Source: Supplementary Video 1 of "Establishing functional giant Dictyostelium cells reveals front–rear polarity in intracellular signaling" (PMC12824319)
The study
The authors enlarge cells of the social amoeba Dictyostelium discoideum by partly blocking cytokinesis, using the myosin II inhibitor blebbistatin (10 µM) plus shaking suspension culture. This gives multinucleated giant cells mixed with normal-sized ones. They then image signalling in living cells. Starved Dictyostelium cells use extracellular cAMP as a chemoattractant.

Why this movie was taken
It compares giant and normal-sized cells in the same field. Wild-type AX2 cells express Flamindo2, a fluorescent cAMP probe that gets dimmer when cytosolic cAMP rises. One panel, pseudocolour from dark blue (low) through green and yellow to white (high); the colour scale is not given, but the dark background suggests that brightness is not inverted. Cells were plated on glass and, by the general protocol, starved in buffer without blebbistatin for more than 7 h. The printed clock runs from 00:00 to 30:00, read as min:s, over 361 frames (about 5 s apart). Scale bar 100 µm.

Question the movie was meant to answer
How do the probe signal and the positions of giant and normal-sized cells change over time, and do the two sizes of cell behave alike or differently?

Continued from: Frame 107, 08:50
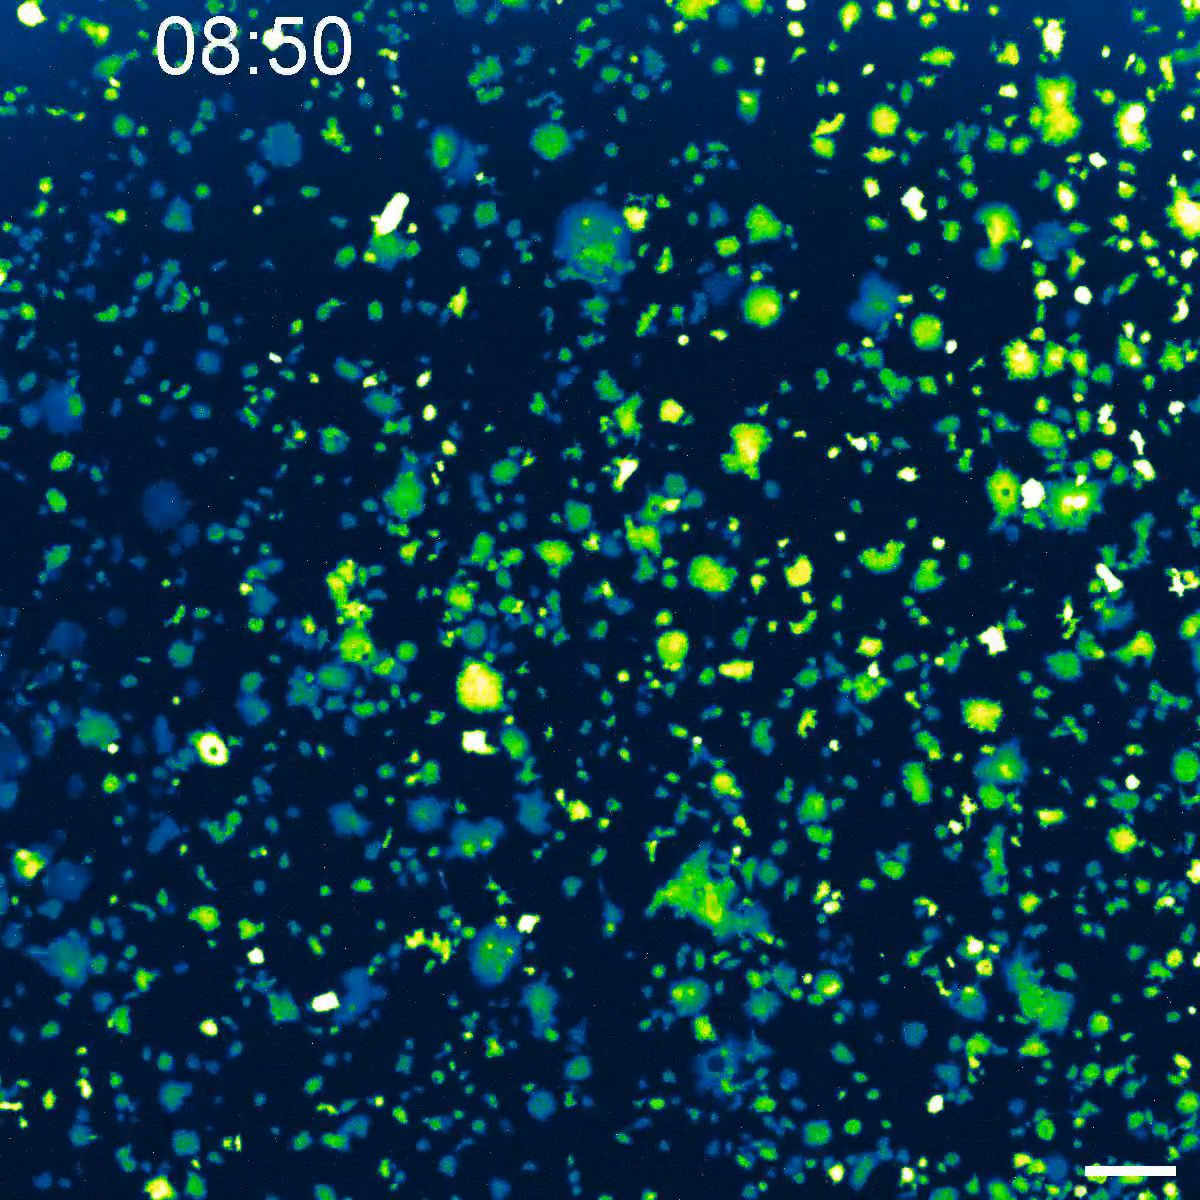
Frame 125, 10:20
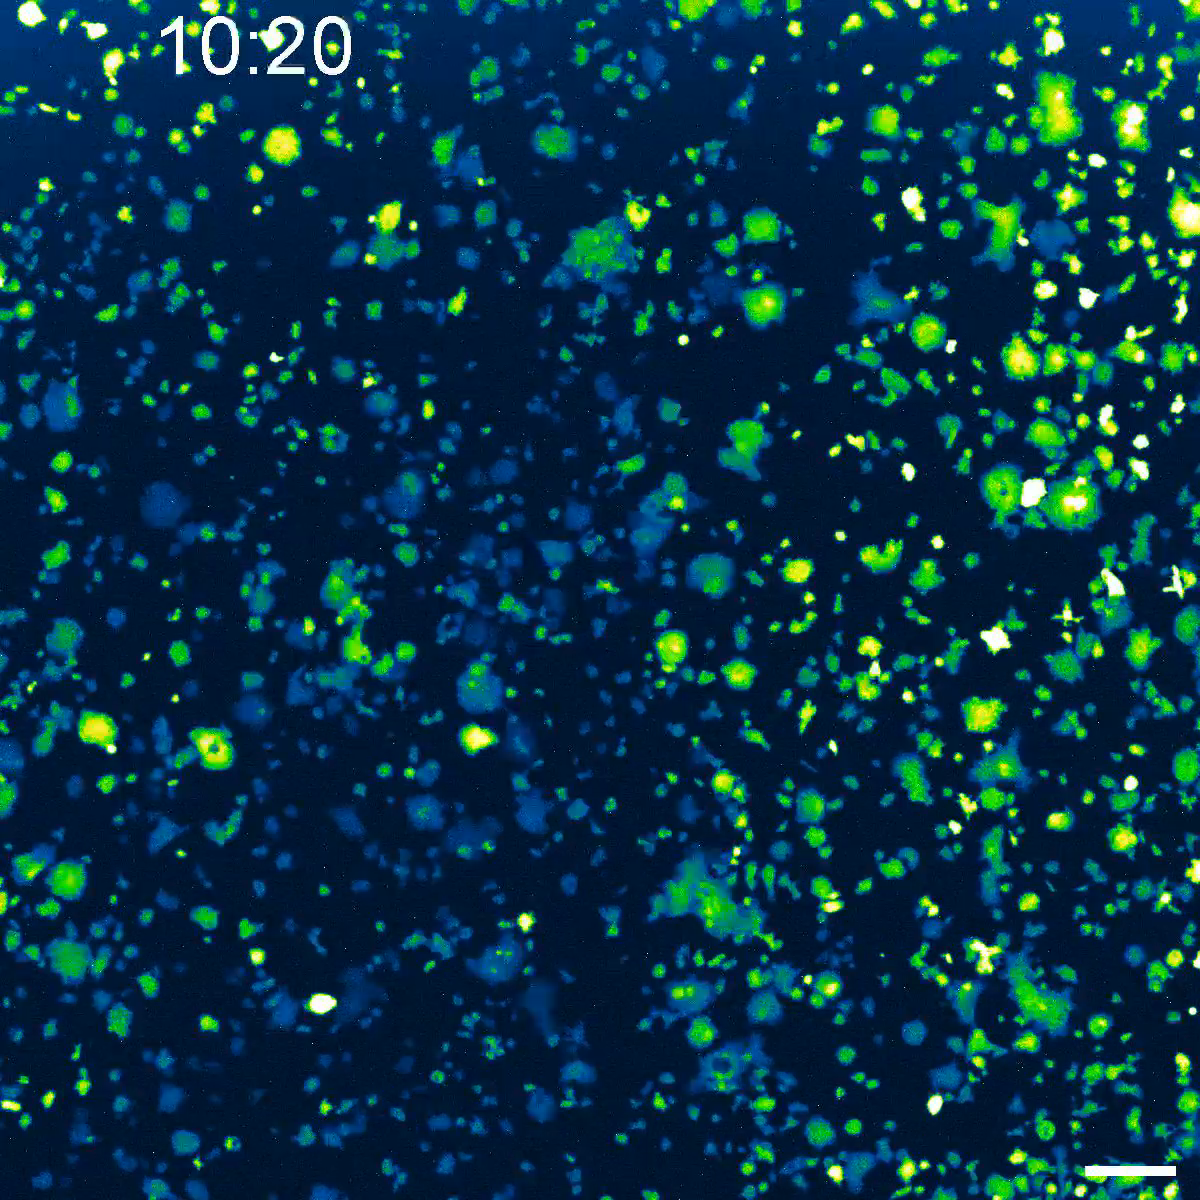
The second cAMP wave has spread into mid-field, recruiting giants and normal-sized cells in sequence. A ring-shaped giant near the entry side dims by 09:20, the brightest mid-field giant between 09:20 and 09:50, and one beyond it by 10:20. The front advances at about 400 µm/min, with the same direction and speed as the first wave. Small cells around each giant fade with it. By 10:20 the large lobed giant is dimming too, while cells farther out stay bright.

Behind the front, the ring-shaped giant recovers within about a minute and giants near the entry margin also brighten, so a large cytoplasm again appears to end its pulse promptly. The ring-shaped giant was still bright at 08:50, so late dimming needn't mean unresponsiveness. One wide giant stays faint, perhaps expressing little probe.

The broad giant that had been spreading since the quiet phase draws in and becomes ragged from about 10:00, some ten seconds after the cells around it dim. This may be a cAMP-triggered contraction, though giants remodelled between waves too. Cells still show little net migration.

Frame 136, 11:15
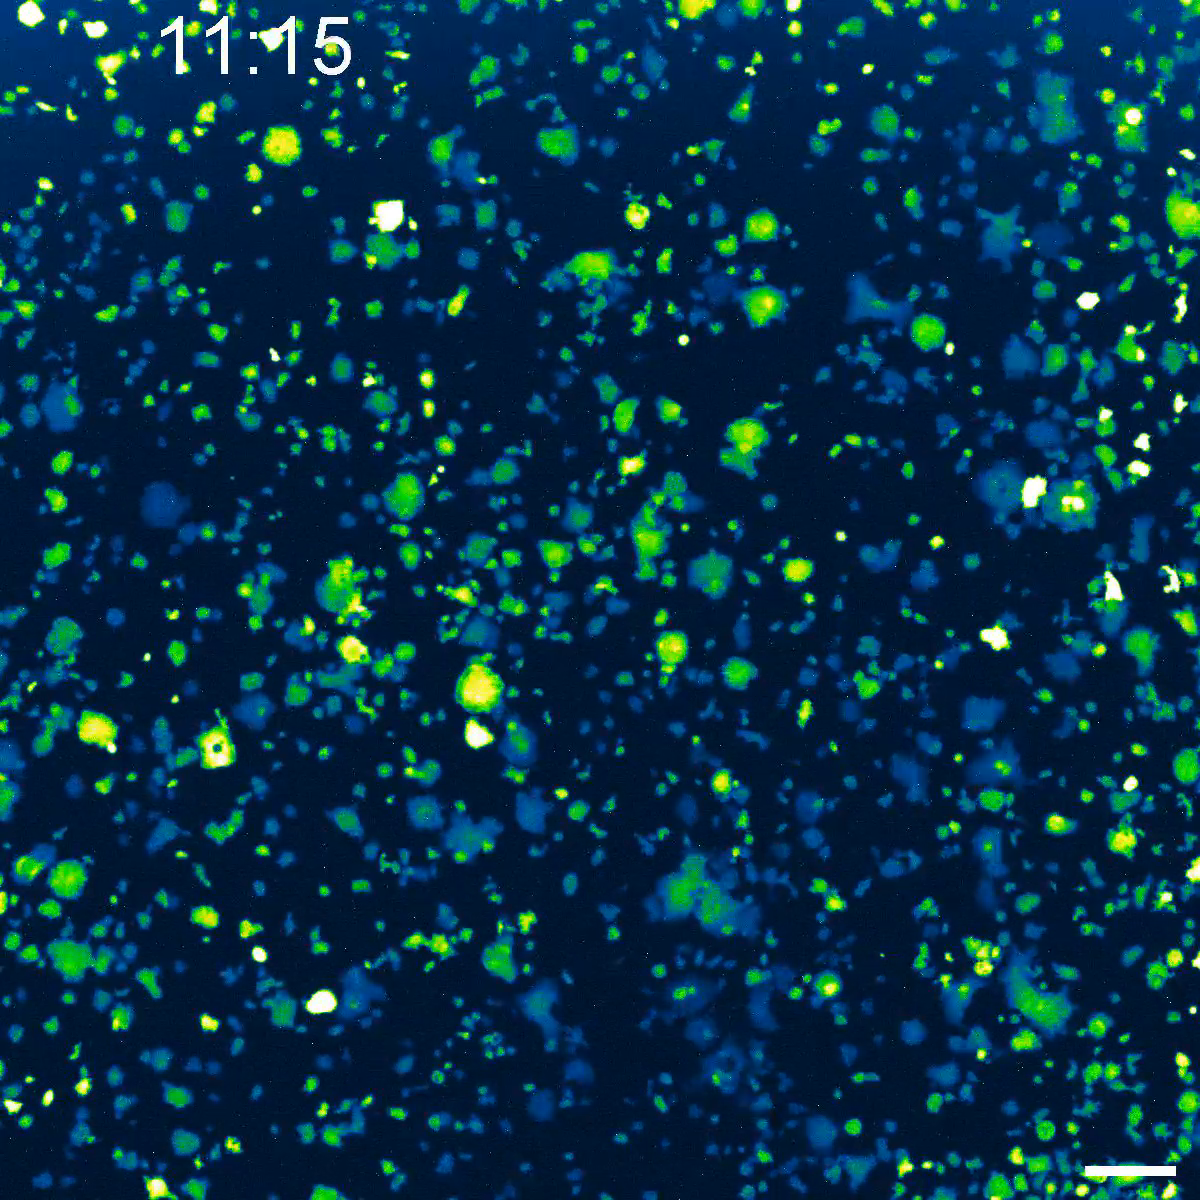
The second cAMP wave has reached the far side, recruiting giants there while giants and normal-sized cells behind it recover. Normal-sized cells between mid-field and the far side fade by about 10:40–10:50. Farther out, a star-shaped giant and a rounded one fall to faint by 11:05, and the nearer of two adjacent giants follows by 11:15. Its partner has dimmed mainly at the rim, with cells nearer the margin still bright.

Mid-field, a large round giant switches from dim to very bright between 10:50 and 11:05, as small neighbours recover. The large lobed giant starts regaining signal at the end facing the wave's origin, while its far end stays dim; cAMP clearance, like its rise, is probably staggered within one cytoplasm.

The ragged giant draws into a compact bright body by 10:40, probably by actomyosin contraction. Two rounded giants stay fairly bright while surrounding cells become faint, yet each loses part of its signal as the front passes, one lowest near 10:50 and one near 11:20. They therefore take part, with a shallower response or a thicker, probe-rich body. Net migration is still slight.

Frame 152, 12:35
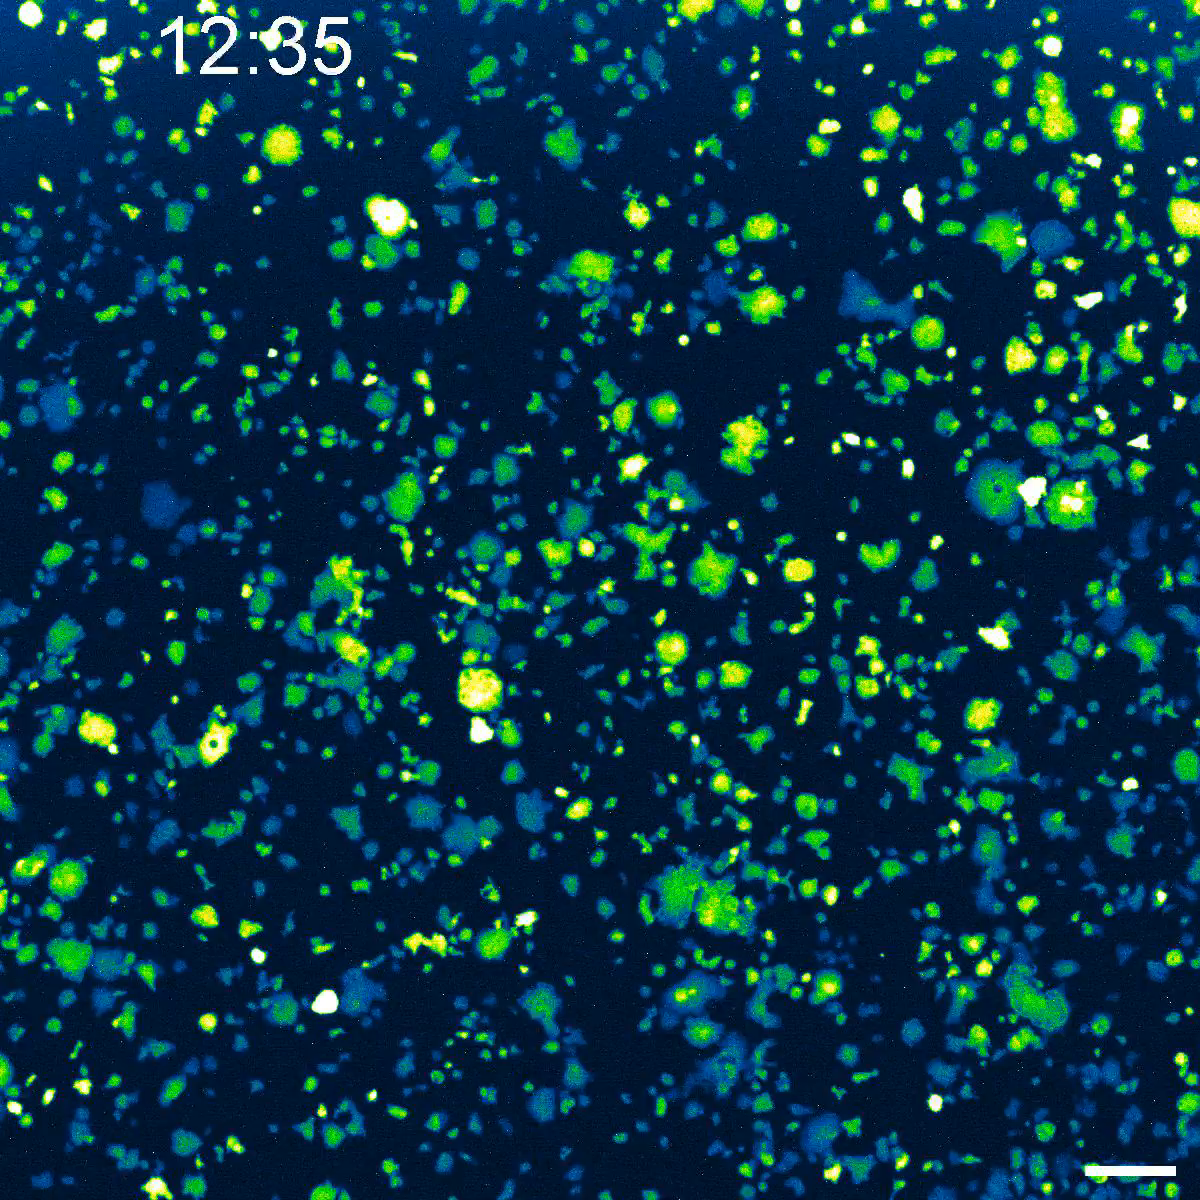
The far-side cells are finishing their second cAMP pulse, and giants recover within the same minute or so as the normal-sized cells around them. The star-shaped giant, its rounded neighbour and the nearer of the two adjacent giants are still dim at 11:40. They begin to brighten by 11:55–12:10, about a minute after dimming. The front meanwhile reaches the far margin: several very bright cells there lose Flamindo2 signal between 11:15 and 11:40, and many along its lower part remain dim at 12:35.

The large lobed giant's far end recovers soon after 11:15. It now looks like two abutting bodies, so my earlier reading of a signal sweeping one cytoplasm could instead be two touching cells responding in turn.

One broad, dim giant becomes compact and bright by 12:35, probably combining cAMP clearance with contraction. A bow-tie-shaped giant stays faint while its neighbours recover, perhaps from low probe expression or thin spreading.

The passing wave did move cells, but barely: averaged over many cells, from normal size up to about 45 µm across, the population steps about 1 µm toward the source as the front crosses it, then stops. That is a directed response far too small to gather cells, and no streams form.

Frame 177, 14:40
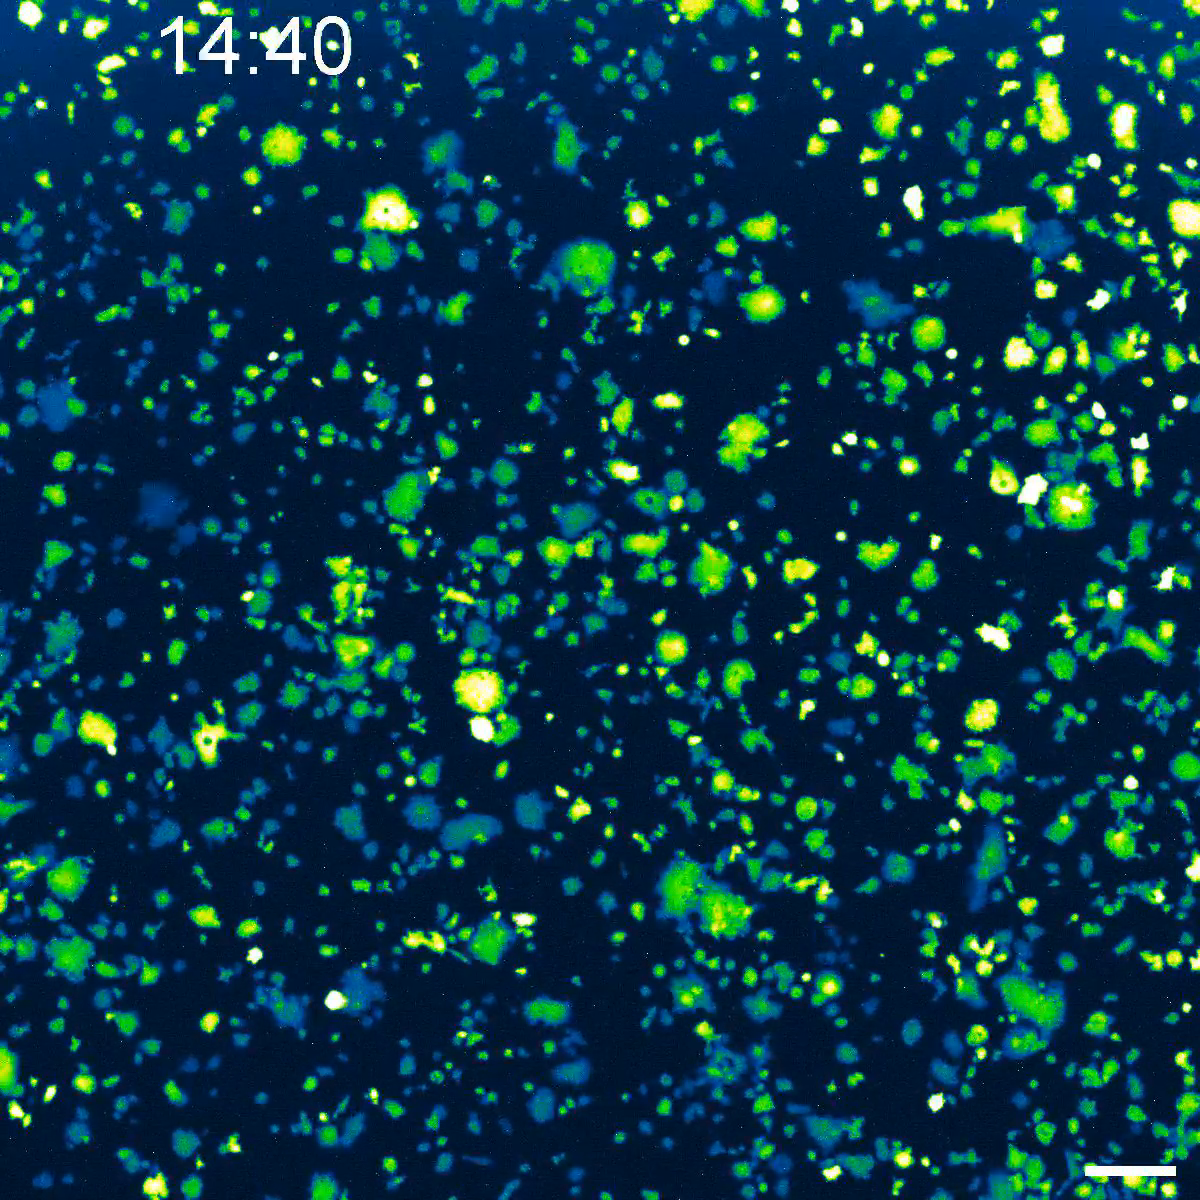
The population is returning to quiet after the second cAMP wave. The last dim cells near the lower far margin, mostly normal-sized, regain Flamindo2 signal between about 12:55 and 13:40, consistent with the front having reached them last. No new front follows, so giants and normal-sized cells behind it are presumably resensitising or waiting for a signal.

The giants' main activity is now mechanical. A broad, dim far-side giant with a dark, probe-free centre starts drawing in by about 13:40, then collapses by 14:10–14:20 from some 65 µm to roughly 40 µm across, ending bright and tapered. Its neighbours hold steady, so concentrated cytoplasm, probably from actomyosin contraction and detachment of its edges, explains the brightening better than falling cAMP. Another giant bends into a crescent, broadens, then narrows into a spindle extending toward the waves' origin. One mid-field giant instead spreads into a smoother disc and loses its brightest areas. The bow-tie giant remains faint even between waves, favouring low probe level or thin spreading over prolonged cAMP. No streams form.

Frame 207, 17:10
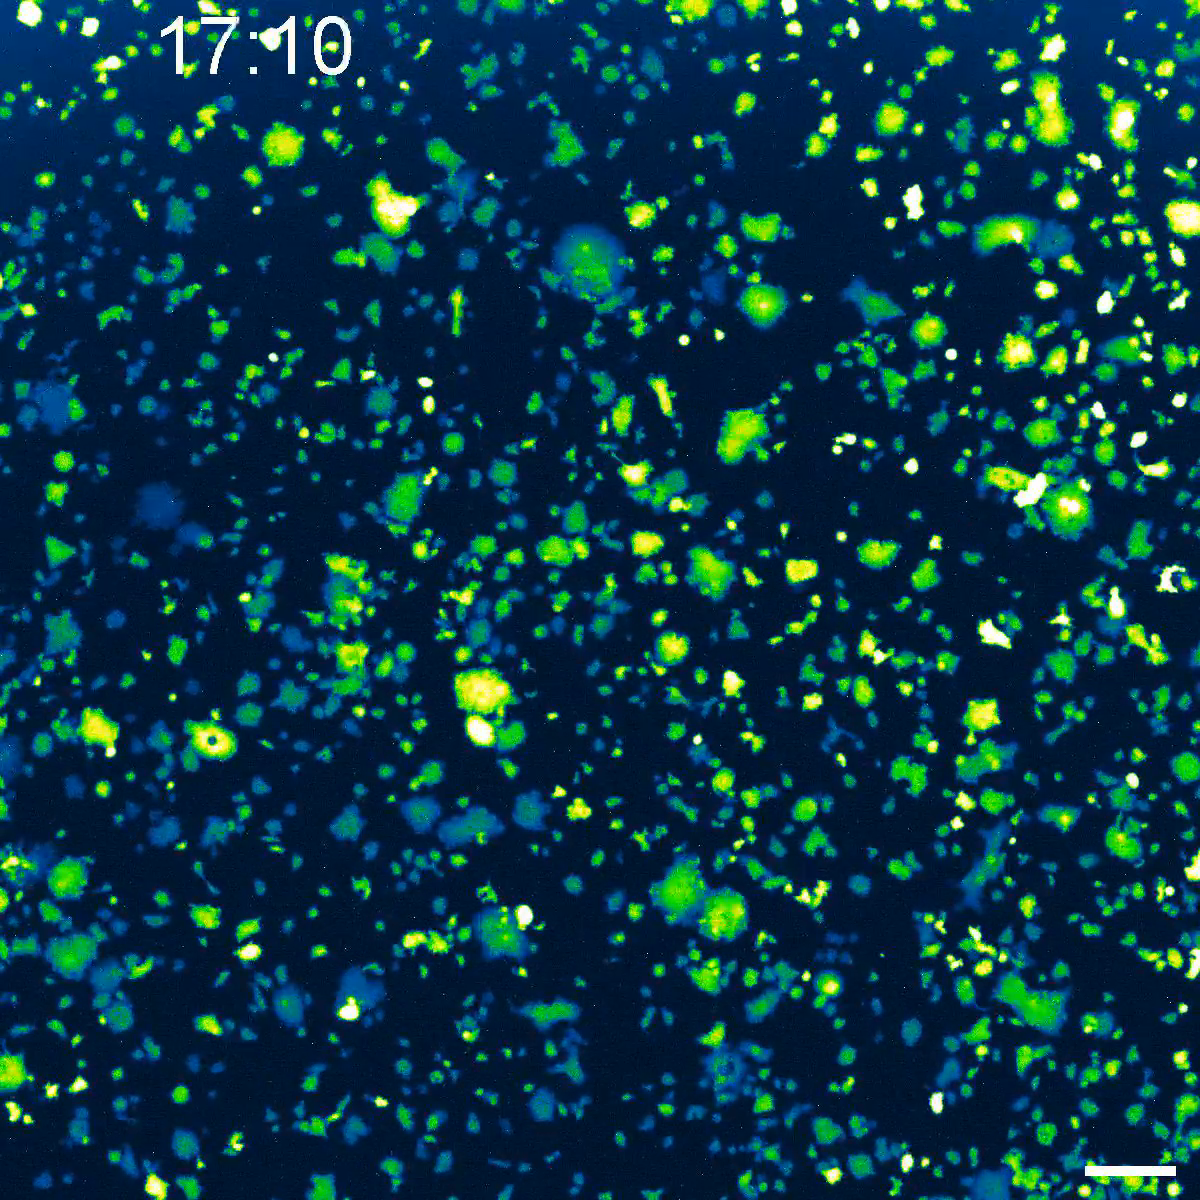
The population remains in the quiet phase between cAMP waves. No dimming front enters by 17:10, slightly before the previous interval of a little over nine minutes predicts one, and giants near the entry side keep their Flamindo2 signal alongside most normal-sized cells. They are probably excitable again by now, but without a new signal this frame cannot show it.

Giants keep remodelling independently. The mid-field disc-shaped giant spreads from roughly 65 to 80 µm, its rim thinning and dimming around a brighter centre, as expected for flattening. This is the giant that had drawn in as the second wave passed, so its spreading fills the interval between waves. The far-side spindle withdraws its long extension toward the waves' origin and broadens into a crescent, so that extension was not sustained chemotaxis. The adjacent giant with the dark centre widens, then narrows by 17:10, while two smaller cells elongate into rods.

The large lobed "giant" now shows two rounded bodies with a clear notch, strengthening the reading of two touching cells. Giants barely relocate, and no streams form.

